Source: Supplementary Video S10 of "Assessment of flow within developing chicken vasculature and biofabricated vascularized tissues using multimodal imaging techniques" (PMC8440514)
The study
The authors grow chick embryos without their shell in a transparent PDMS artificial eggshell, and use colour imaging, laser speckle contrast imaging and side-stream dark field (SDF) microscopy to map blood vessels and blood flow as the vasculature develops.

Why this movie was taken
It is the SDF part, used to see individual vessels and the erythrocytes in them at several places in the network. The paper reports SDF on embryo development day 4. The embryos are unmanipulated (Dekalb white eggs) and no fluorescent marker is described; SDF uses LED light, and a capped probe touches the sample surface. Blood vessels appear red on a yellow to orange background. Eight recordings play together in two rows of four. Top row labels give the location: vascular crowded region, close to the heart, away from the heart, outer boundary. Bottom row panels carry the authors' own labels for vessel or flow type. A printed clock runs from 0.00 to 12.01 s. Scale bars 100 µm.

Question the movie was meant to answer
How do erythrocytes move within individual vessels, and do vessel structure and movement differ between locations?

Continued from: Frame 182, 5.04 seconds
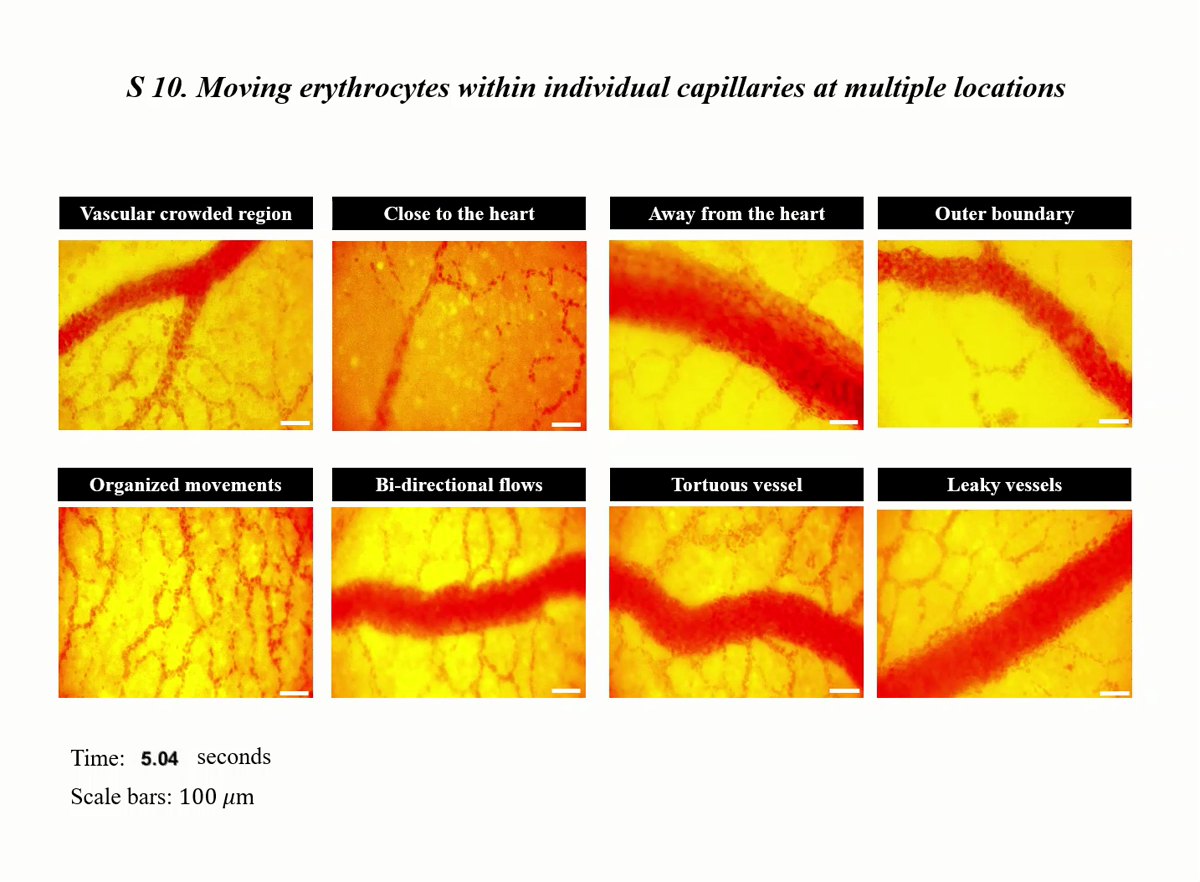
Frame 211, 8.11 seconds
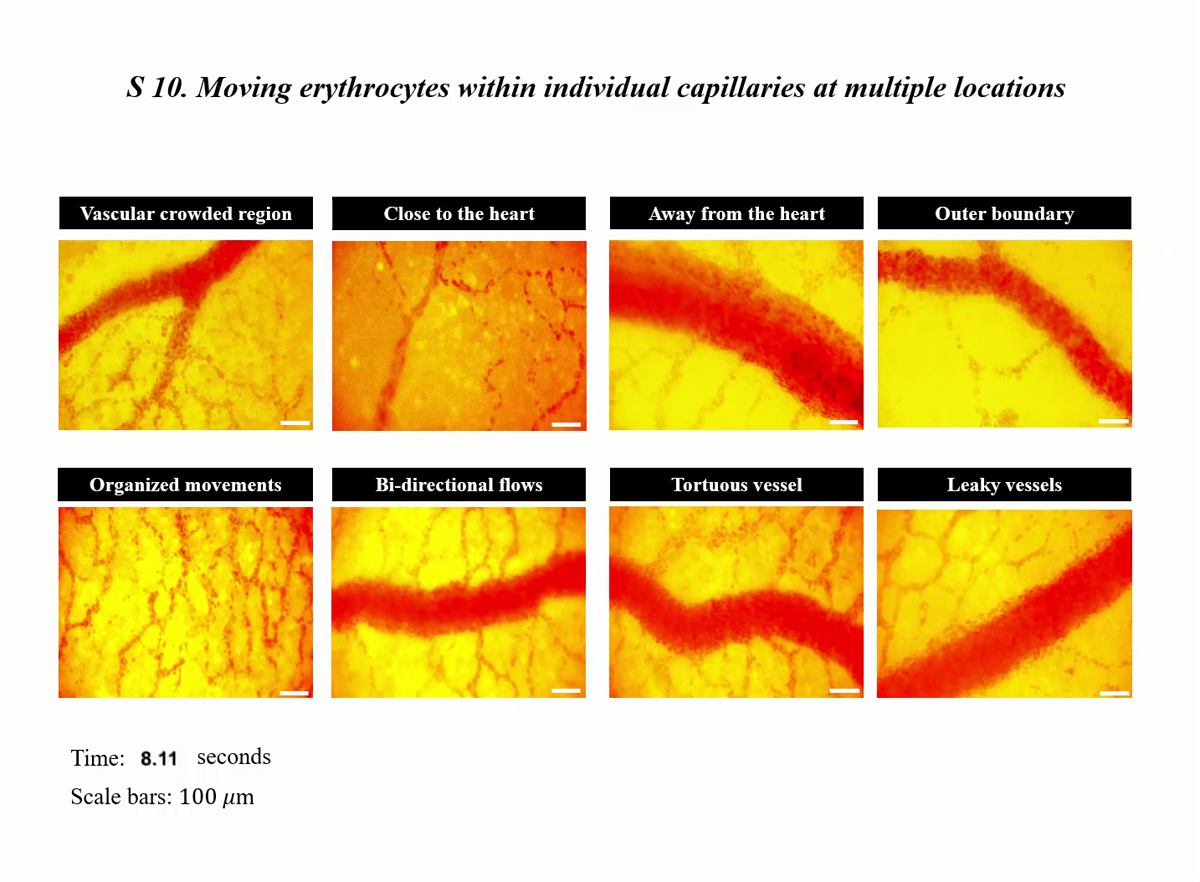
The small erythrocyte cluster at the outer boundary is probably stalled. It looks slightly paler at 8.11 s than at 5.04 s, but its internal pattern stays almost unchanged over seconds while trunk cells a short distance away move at about 170 µm/s. Cells leaving or rearranging would alter that pattern, so slowly falling contrast is the likelier cause of the paling. A blind or barely perfused sprout in the still-growing network would hold cells this way, though a vessel seen end-on with trapped cells could too.

Near the heart, short dense groups of erythrocytes sit in the side branch close to the upper junction, and the slender vessel's upper column is more continuous than at 5.04 s. The lower column's load is steady, and clumps are replaced within about 0.1–0.2 s, so this is a passing arrangement, not a new division of supply.

Away from the heart, the paler stream alternates between grainy and streaked beside the persistent dense stream, both moving the same way. The crowded side branch still holds and surges. The "leaky" vessel's edge cells move along the wall without a spreading cloud.

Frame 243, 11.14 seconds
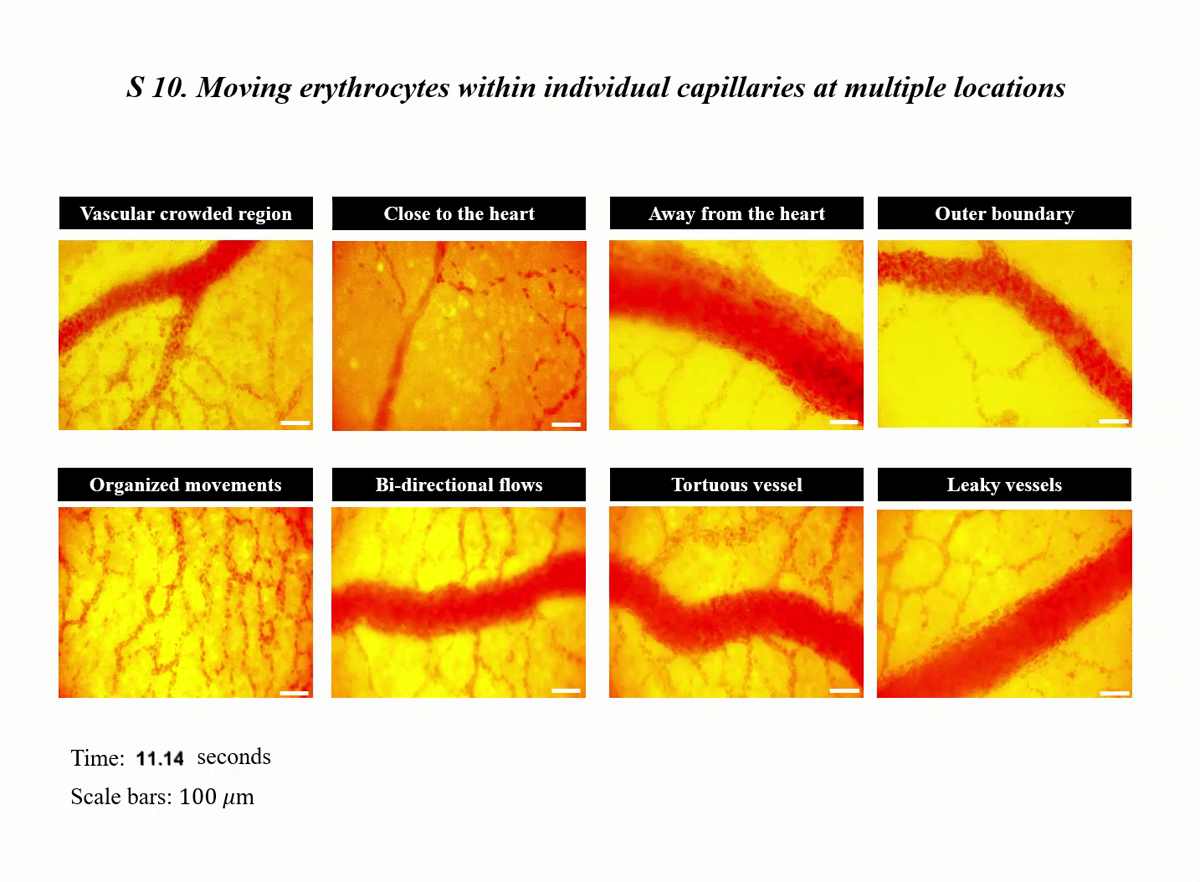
The slender vessel near the heart carries a steady average load of erythrocytes, with rapid fluctuations on top. Its lower column looks nearly continuous at several views between 8.44 and 11.14 s, but its light absorption stays within the same range as earlier, and its narrower upper stretch keeps switching between continuous and broken. No sustained filling has begun, so no slow change in how upstream junctions share cells is needed. The side branch likewise keeps exchanging its beaded clumps.

Away from the heart, both margins of the trunk and the boundary between its streams creep the same way across the field, so tissue or probe drift explains the altered outline, and the paler stream has not widened. The two streams still move in one direction.

In the crowded region, the side branch continues its holds and surges. In the plexus, files move one way, and capillaries around the vessel labelled bidirectional empty into it from both sides. The "leaky" vessel's edge and nearby capillaries sharpen together, so its ragged look at 8.11 s owed something to focus. No erythrocyte cloud spreads beside it.

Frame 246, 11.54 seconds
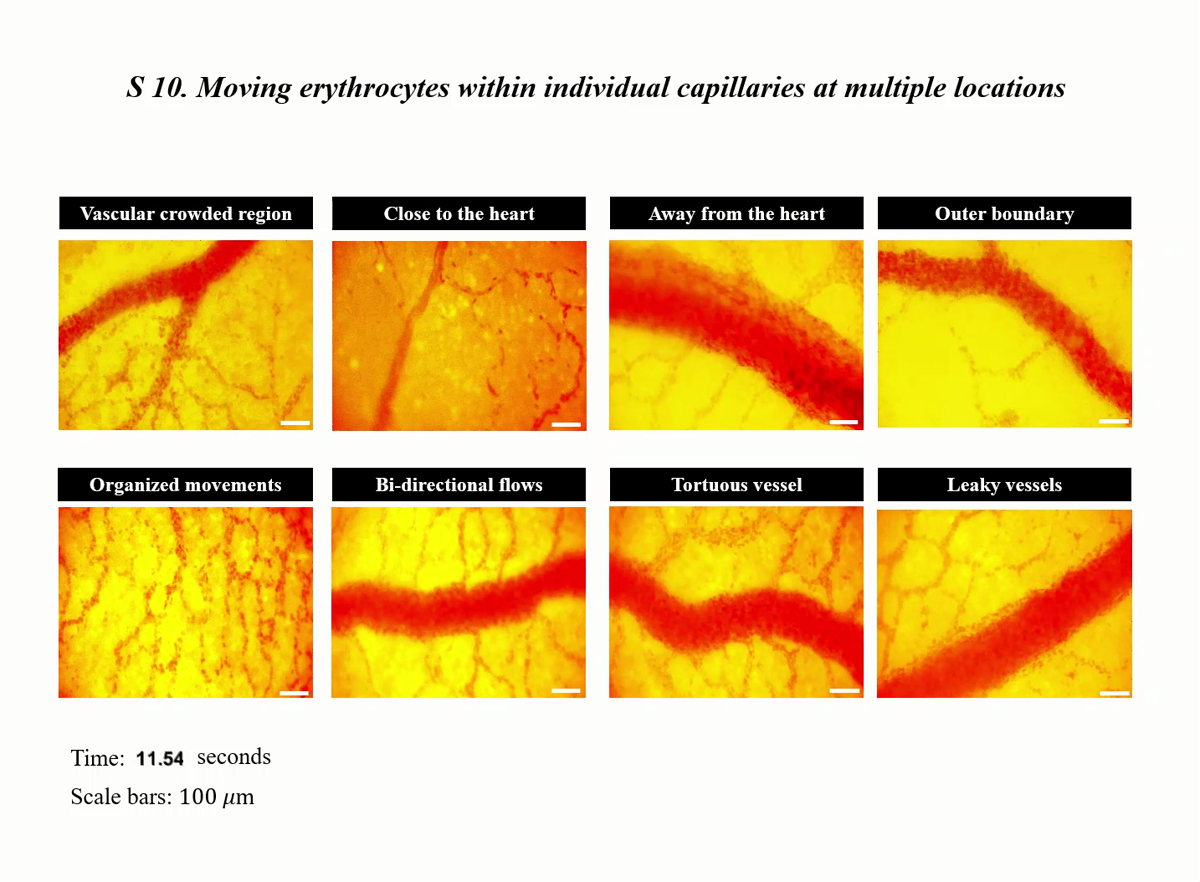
The trunk away from the heart has not slowed or been resupplied differently; its recording starts over at 11.38 s, so the thinner, broader-looking paler stream follows a jump back to the start. After the break its outline and the band's width match those at the start of the recording. Its paler stream shows wall-parallel streaks at 11.51–11.54 s, which fits brisk flow, not a late, slow phase of a heartbeat.

Near the heart, the slender vessel's lower column stays within its usual range of load. Cells regroup in the fine branches, where the inner one briefly holds a longer beaded file and then only a few cells, as expected where cells pass faster than the views can follow. The side branch close to the upper junction also loses some clumps.

The cluster at the outer boundary keeps its pattern, still compatible with a poorly perfused sprout. Capillaries around the bidirectional and tortuous vessels empty into them as before. The "leaky" vessel shows no spreading cloud.

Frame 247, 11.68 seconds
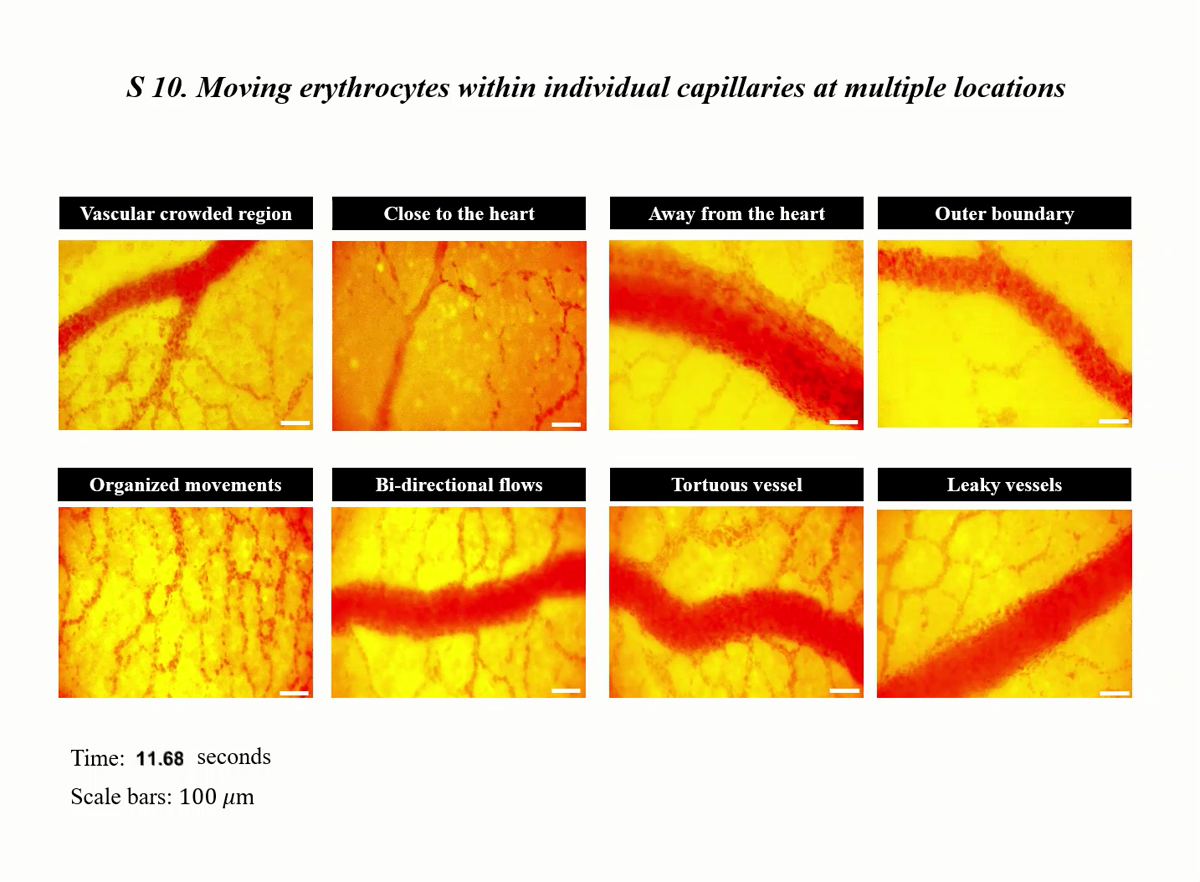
Blood in the outer-boundary trunk is probably unchanged, because this recording starts over at 11.68 s. The trunk, its side capillaries and the surrounding field all take on the paler opening image held at 0.00 s, so the pale middle stretch is not a sparse batch of erythrocytes passing through. The small cluster on the capillary side darkens against its surroundings as the image jumps back; its persistence across the break therefore adds no evidence about how slowly its cells exchange.

Away from the heart, the paler stream remains streaked to moderately grainy beside the dense band, as in continuing brisk flow. This stretch replays the passage seen at about 11.64 s, so it cannot show a repeated surge. In the crowded region, the side branch's cells are nearly held at this moment, a quiet phase between surges.

Near the heart, the slender vessel keeps its load. Beside the "leaky" vessel, erythrocytes still line the edge without spreading outward.

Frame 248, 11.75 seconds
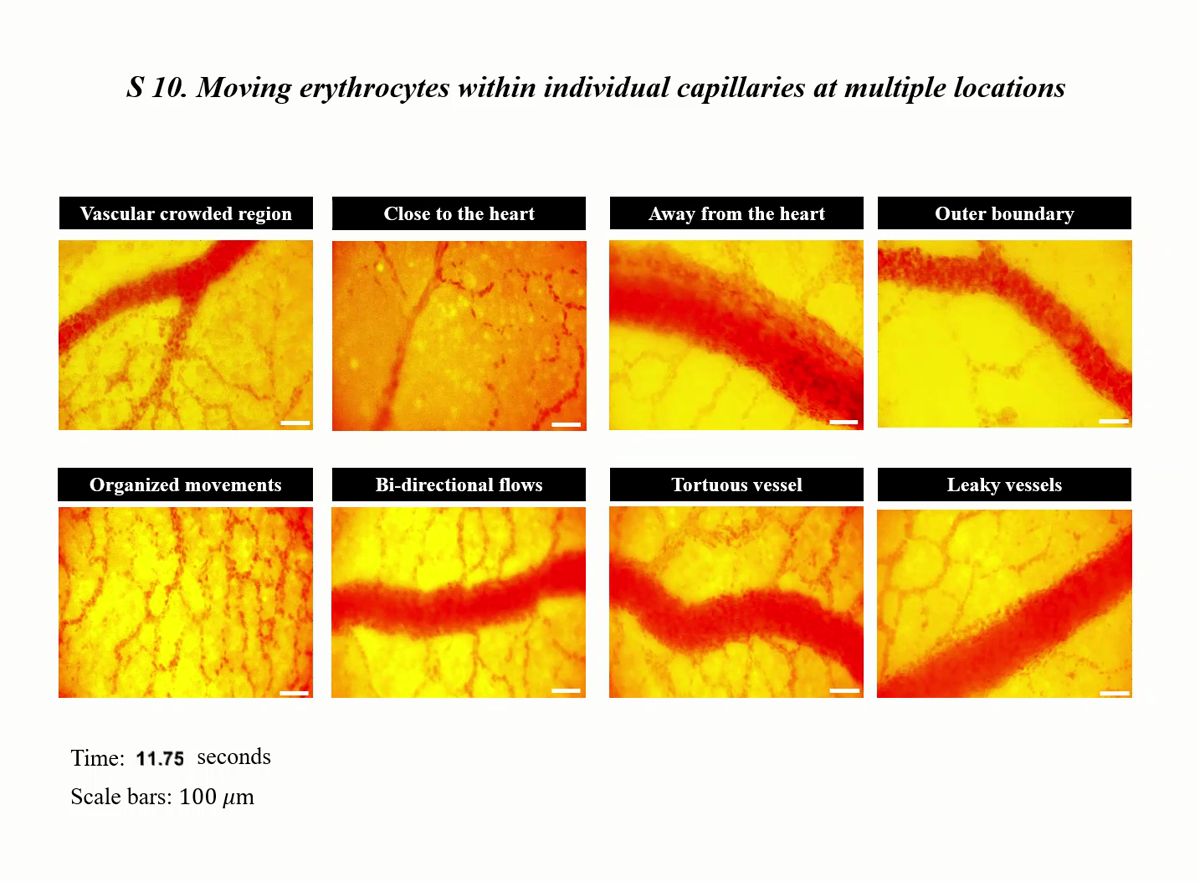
The outer-boundary trunk kept much the same erythrocyte load over these 0.07 s, despite looking fuller. Its restarted recording is regaining contrast, so the pale middle stretch, the thin side capillaries and the small cluster all darken together. Refilling a few hundred micrometres this quickly would need flow of several millimetres per second, far above the roughly 170 µm/s at which this trunk's cells move.

Away from the heart, wall-parallel streaks persist in the paler stream and the dense stream keeps its side, consistent with brisk flow continuing in one direction.

Near the heart, the arms meeting at the upper junction show more clearly and the slender column looks slightly less even, while nearby clumps stay crisp. The lower column's load is unchanged, so a moment of slower flow that lets cells be resolved is likelier than a new division of cells. The "leaky" vessel shows no spreading cloud, and capillaries in the bidirectional field still lie along the same paths into the large vessel.

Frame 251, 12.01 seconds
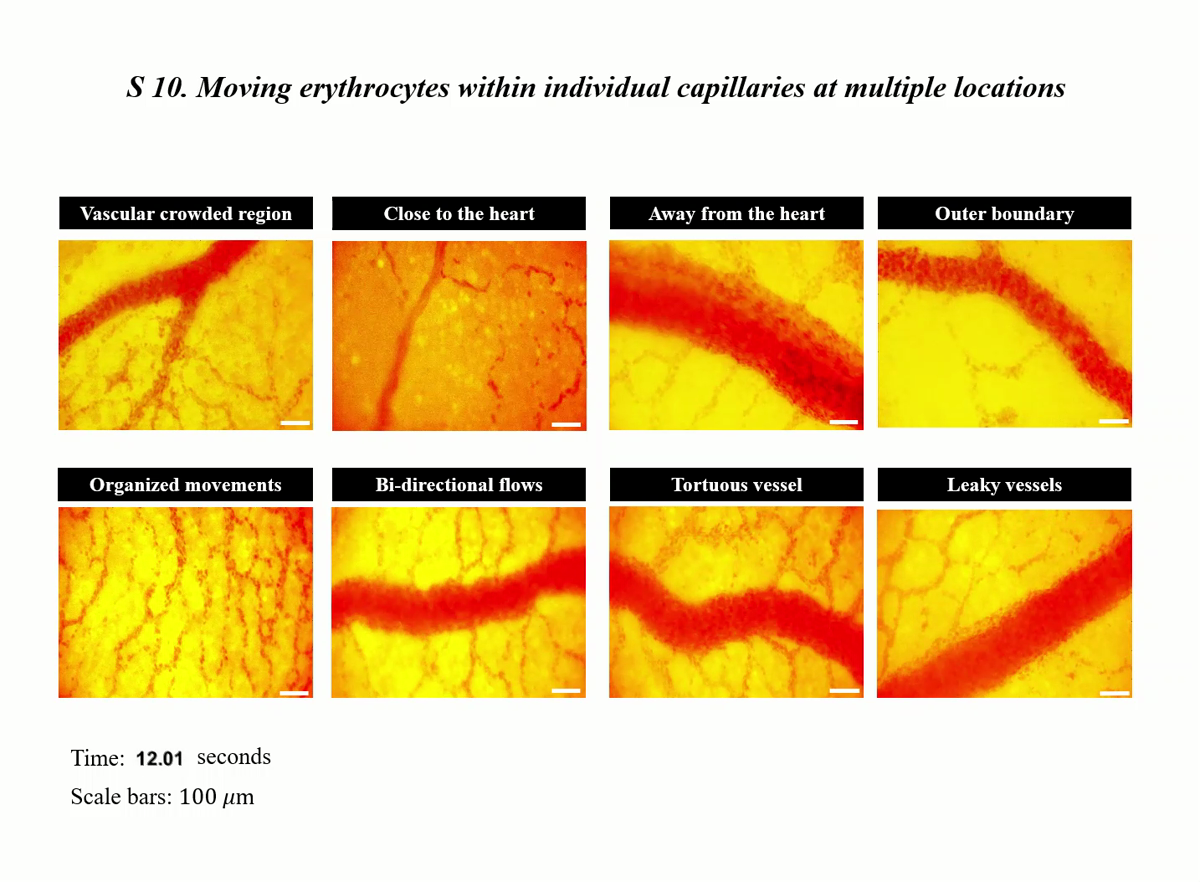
The trunk away from the heart probably slows briefly at the end. Its paler stream changes from wall-parallel streaks at 11.75–11.81 s to resolvable erythrocytes by about 11.95–12.01 s, while the dense stream keeps its side and the nearby capillaries remain traceable. That decline could be part of a heartbeat, but no regular rhythm is detectable in this trunk.

Near the heart, one arm of the upper junction appears to lose its cells and the slender vessel becomes smoother between 11.81 and 11.95 s because the recording there starts over. The last views again show the smooth column and drawn-out side-branch cells that follow that break, not a shift of supply between arms.

Overall, large trunks carry dense columns, fine channels carry separated cells, and no vessel remodels visibly. The crowded side branch, probably arterial, is fed in surges; capillaries around the trunk away from the heart and the bidirectional and tortuous vessels drain into them, so these are probably veins. Opposing flow is shown by capillaries entering the bidirectional vessel from both sides, not within its trunk. No erythrocyte leakage is demonstrated.

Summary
The day-4 chick heart drives haemoglobin-rich erythrocytes through a branched network of trunks and fine capillaries. SDF reveals the cells, so apparent vessel width reflects cell filling as well as lumen size. No vessel remodelled visibly over the 12 s.

In the crowded region, cells in the side branch moved away from the trunk in holds and jumps, about 1.6 times a second, while the channels beyond it flowed more evenly. This branch is probably arterial and the jumps heartbeats. Capillaries around the trunk away from the heart, the bidirectional vessel and the tortuous vessel carried cells into them, so those three are probably veins. The parallel capillaries of the organized field all flowed one way.

Near the heart, the slender vessel's lower column kept a steady load; its patchy and smooth appearances alternated too fast to follow and probably reflect changes in speed more than supply.

Each recording loops separately. The abrupt jumps at 11.38–11.95 s and 0.13–0.93 s are recordings starting over with a paler opening image, and several fields drift slowly by 25–70 µm. The clock's second pass replays the same footage, so it is not independent repetition.

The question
The movie answers this largely. Cells moved at roughly 40–160 µm/s in the organized capillaries, 50–190 µm/s in capillaries draining into the presumed veins, 200 µm/s in the outer branch near the heart, 170 µm/s in the outer-boundary trunk and 400 µm/s in the paler stream away from the heart. They crept at about 10 µm/s in the outer-boundary side capillaries. These are averages from views about 0.1 s apart, and faster flow near the heart could not be followed. Structure also differs, from beaded single files to dense trunks about 100–250 µm wide. Distance cannot be separated from vessel type and size. Opposing flow is seen between capillaries entering the bidirectional vessel from its two sides, while both margins of the trunk move one way. Leakage is not demonstrated.

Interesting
Two streams in one trunk: the dense and paler bands persist away from the heart and move in the same direction. Tributaries with different haematocrits may be joining without mixing. I am moderately confident; overlapping vessels with parallel flow remain possible. Depth imaging or dye injection into one tributary would test this.

Pulses in a feeding branch: the crowded side branch almost stops between surges while its parent trunk and capillaries keep moving. Damping beyond the branch would even out oxygen delivery. I am fairly confident of the stop-and-go motion, less so that each surge is one heartbeat. Recording the heart together with the branch at high speed would settle it.

Granular edge without escape: in the "leaky" vessel, resolvable edge cells travel along the wall at a few hundred µm/s, and the tissue outside does not darken over 12 s. They are probably cells in the thin margin of the blood column. Slow plasma leakage would be invisible here; a labelled endothelium with fluorescent dextran would test it.

A stalled cluster: the small group of cells at the outer boundary keeps its pattern for seconds beside slowly creeping capillaries. It may lie in a blind sprout; following it for hours would show whether flow begins.

